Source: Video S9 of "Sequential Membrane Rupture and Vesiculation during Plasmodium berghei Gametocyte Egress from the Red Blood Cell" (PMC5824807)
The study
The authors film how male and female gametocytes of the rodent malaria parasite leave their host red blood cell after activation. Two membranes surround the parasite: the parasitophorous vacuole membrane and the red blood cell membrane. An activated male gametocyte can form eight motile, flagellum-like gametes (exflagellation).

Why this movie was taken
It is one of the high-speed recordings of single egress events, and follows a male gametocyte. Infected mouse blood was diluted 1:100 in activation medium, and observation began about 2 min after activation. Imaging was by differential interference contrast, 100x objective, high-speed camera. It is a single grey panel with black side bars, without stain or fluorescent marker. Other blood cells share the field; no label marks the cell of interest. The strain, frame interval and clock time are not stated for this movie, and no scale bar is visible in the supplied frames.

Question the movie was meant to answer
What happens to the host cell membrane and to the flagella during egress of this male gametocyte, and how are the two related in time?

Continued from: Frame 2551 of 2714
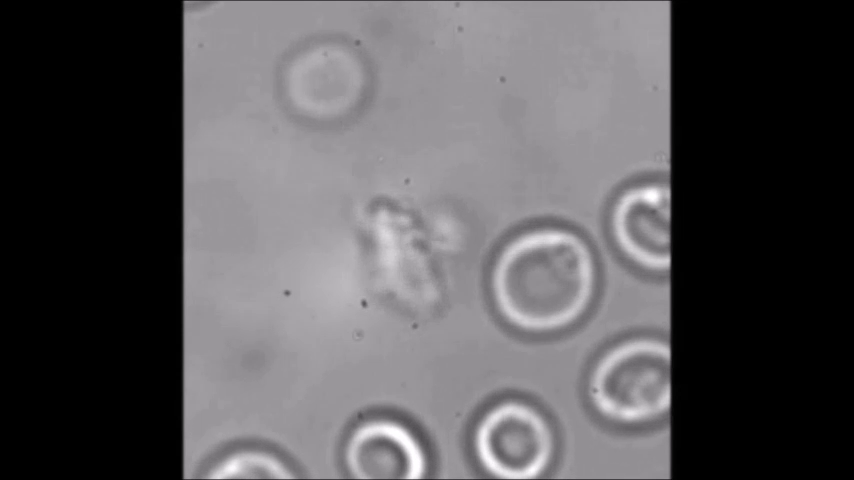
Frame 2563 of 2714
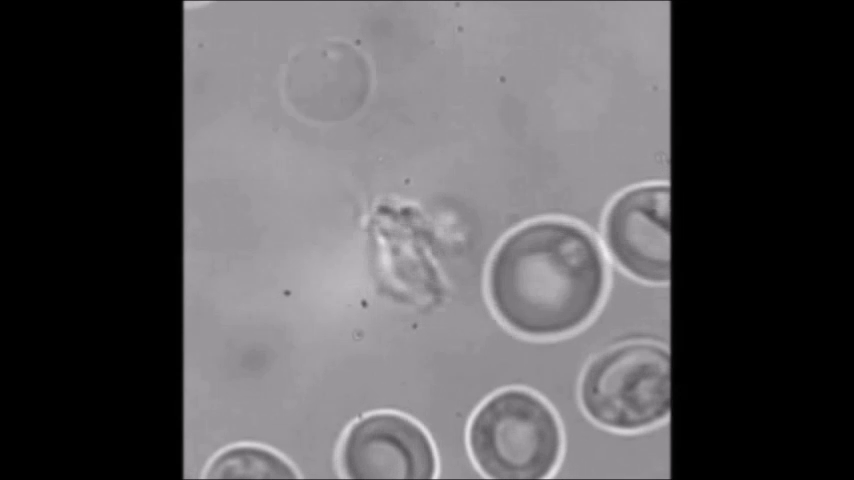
The male gametocyte stays collapsed and elongated, with no clear free flagellum. The one abrupt change is focal: every intact red cell reverses rim contrast in the same step, and the pattern then holds. At this depth the body shows streaks along both long sides, meeting near the end away from the ghost, with two dark clumps, probably haemozoin, at the other end. The returning streaks fit lasting structures at a fixed level, either stiff axoneme bundles or pleated membrane, and they show no bend in the last samples. A small bright knob with a faint trace reappears at the corner nearer the ghost, so the thin process probably never withdrew.

The vesicle cluster resolves into several small spots still beside the parasite, which fits tethered membrane fragments of unknown origin.

The ghost again has a thin rim and an interior matching the medium, while the intact cells look dense, favouring near-complete haemoglobin loss. The cell at the field's edge shows a large lobed body, probably another parasite still enclosed by its host.

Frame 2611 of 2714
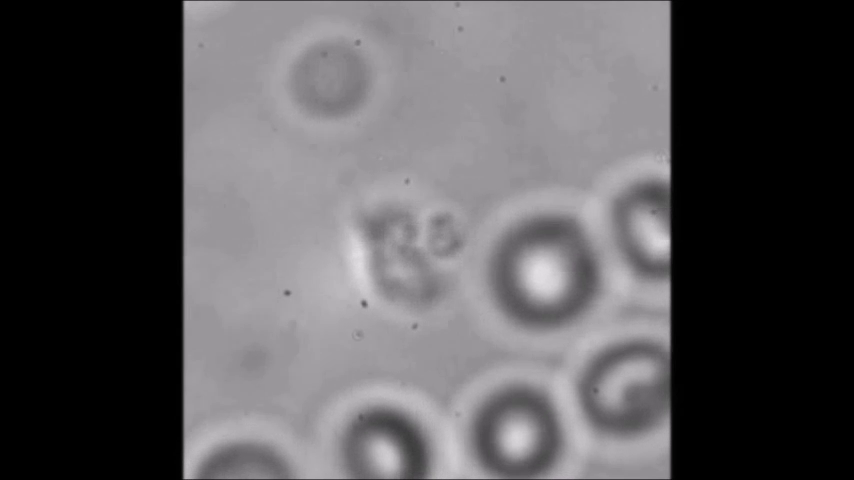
The male gametocyte keeps its collapsed body, but the thin process at its corner nearer the ghost is now at its longest. Whenever the focus reaches its level, it runs out toward the ghost for more than a third of the body's length. At comparable depth it was clearly shorter before, so it has kept growing and was not merely uncovered. A dark spot still marks its tip. A flagellum sliding slowly out of the cell fits this well, since *P. berghei* axonemes average about 14 µm before exit (PMC10719364) and only part of one need be free. Its nearly straight, slowly changing course shows no beat, so if it is a flagellum it is barely motile; a drawn-out membrane tether remains possible. Its disappearance in the last, most defocused view does not show withdrawal.

The vesicle shows as a ring, fades, then ends as a compact, mottled body behind a narrow bright cleft. It has not drifted away, so it is probably still tethered.

The ghost darkens and pales with focus, so my last note's case for near-complete haemoglobin loss was too firm. The intact red cells have not lysed.

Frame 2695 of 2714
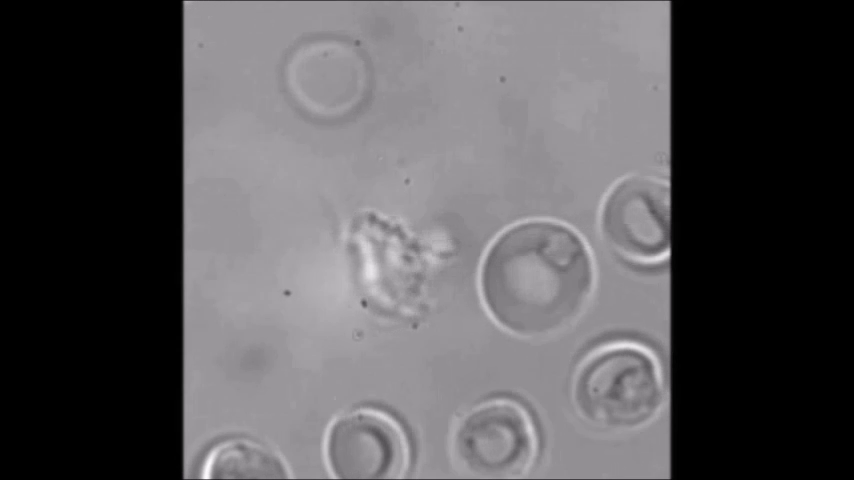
The male gametocyte stays collapsed, but the free end of its thin process moves. The focus holds nearly steady through most of this interval, and the ruffled outline and internal mesh change little. Beyond the corner near the ghost, a small bright spot marks the tip of the faint process, and it wanders irregularly from side to side by up to about a quarter of the process's length while the body only shifts slightly. The movement passes no wave along the process, so it could be a weak, slow flagellum or a flexible strand shaken by thermal motion. Either way it is far from the lashing of a normal microgamete, and most axonemes are probably stalled, stiff or still trapped in the body.

A late focus shift brings back the process with a dark spot at its tip, about as long as before, so it has not withdrawn. It also reveals the long ridge and beaded granules, probably haemozoin, along the side facing the larger red cell. The vesicle cluster returns to a bright patch beside the body, so the cleft in my last note was probably a focus effect and no sign of detachment.

The larger red cell's inclusion again resolves as a bounded compartment, probably a parasite, and its host remains intact.

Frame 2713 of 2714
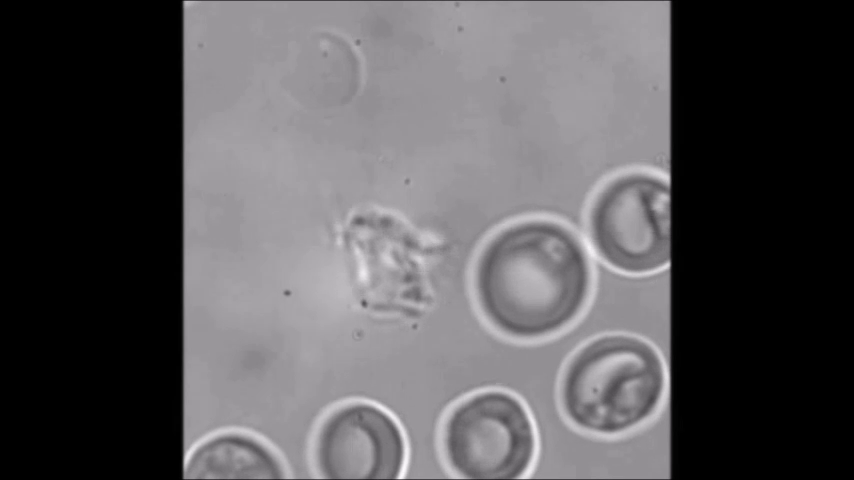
The male gametocyte ends the recording collapsed, with one thin process beyond its corner and no normally beating flagellum. The one abrupt change is focal, since all the intact red cells take on broad bright rims together. The process stays visible as a faint streak with a pale spot near its tip, spread away from the body, so it persists to the end. The body holds nearly the same pattern, which supports other axonemes that are stalled, stiff or trapped, although a small beat could be missed.

At this depth, short parallel streaks and dark clumps, probably haemozoin, appear at the end away from the ghost. The vesicle cluster becomes a pointed patch with a thin dark line toward the larger red cell. That line could be a membrane edge or a short stretch of flagellum, so "vesicle" may be too simple a label.

Across the recording, the smooth contour disappeared as the rounded cell collapsed, about 500 frames before the process first appeared. A confining membrane, most likely the host's, therefore failed first, and a slow, incomplete exit followed. The neighbouring red cells stay intact, including those probably infected.

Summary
In other work, activated male *Plasmodium* gametocytes replicate DNA and assemble eight axonemes in the cytoplasm. They open the vacuole membrane before the host membrane (inside-out egress, PMC6766862), and the perforin PPLP2 is needed for the host membrane to rupture (PMC7349110). Here, the likely male gametocyte begins about 2 min after activation without a visible haemoglobin-rich host. From frame 1 to about 1816 it stays rounded inside a thin smooth contour, off-centre within it at frames 61 to 111 and clear again from about 1576. Its granules, probably haemozoin, rearrange slowly; the interior pattern changes little over ten frames.

From about frame 1821 the contour gathers to one side and is lost, the body is angular by about 1870, and a dome rounds up into a ring-shaped body, probably a membrane vesicle, by about 1910. The parasite then elongates and holds a collapsed form. A thin process first shows at a corner at about frames 2321 to 2331 and lengthens to about two-fifths of the body's length by 2581. Its tip wanders irregularly at frames 2621 to 2676, but no travelling wave is seen. Clock times are unavailable because the frame interval is unknown.

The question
The movie gives an order. The confining membrane fails first (frames about 1821 to 1870) and probably rounds up into vesicles; the candidate flagellum emerges about 500 frames later. Focus does not easily explain the delay, because the corner is bare at frames 2246 to 2296 at a depth close to that showing the stub at 2321 to 2331, and the process keeps lengthening at matched depth afterwards. The membrane is most likely the host's, being the outermost one to go, but host and vacuole membranes are not labelled. The process extends and sways slowly without lashing. In another male of this study (video S5), the interior churned before egress and a waving flagellum followed, so exflagellation here looks weak and abnormal. No beating was seen before, during or after the rupture, so in this cell the opening needed no visible flagellar beat. A membrane strand instead of a flagellum, or flagella hidden at other depths, cannot be excluded.

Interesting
1. The parasite lacks a visible haemoglobin-rich host long before it collapses, yet a closed-looking contour surrounds it. The host may lose haemoglobin first and its membrane later, in two steps. Confidence is moderate for a membrane and low to moderate for its being the host's. Labelled host membrane (such as anti-TER-119), a vacuole-membrane marker and a host-cytosol dye, filmed from activation, would separate these.

2. The probable vesicle forms as the contour is lost and stays beside the parasite to the end. Membrane remnants may stay tethered, perhaps hindering gamete detachment. Confidence is moderate for persistence and low for origin, since a parasite bleb is possible. The same markers, followed by correlative electron microscopy, would identify the membrane.

3. Rupture and flagellar vigour can come apart. Here the membrane opens around a quiet parasite, whereas in other work *P. berghei* males lacking MTRAP form motile axonemes but stay trapped inside the vacuole membrane (PMC5104695). This suggests that beating is neither needed nor sufficient for opening. Confidence is moderate for the quiet interior and low for the cause, which could be faulty axonemes, adhesion to the glass or the cell's poor condition. Tubulin-labelled axonemes, non-adhesive chambers and mutants with immotile axonemes would distinguish these.

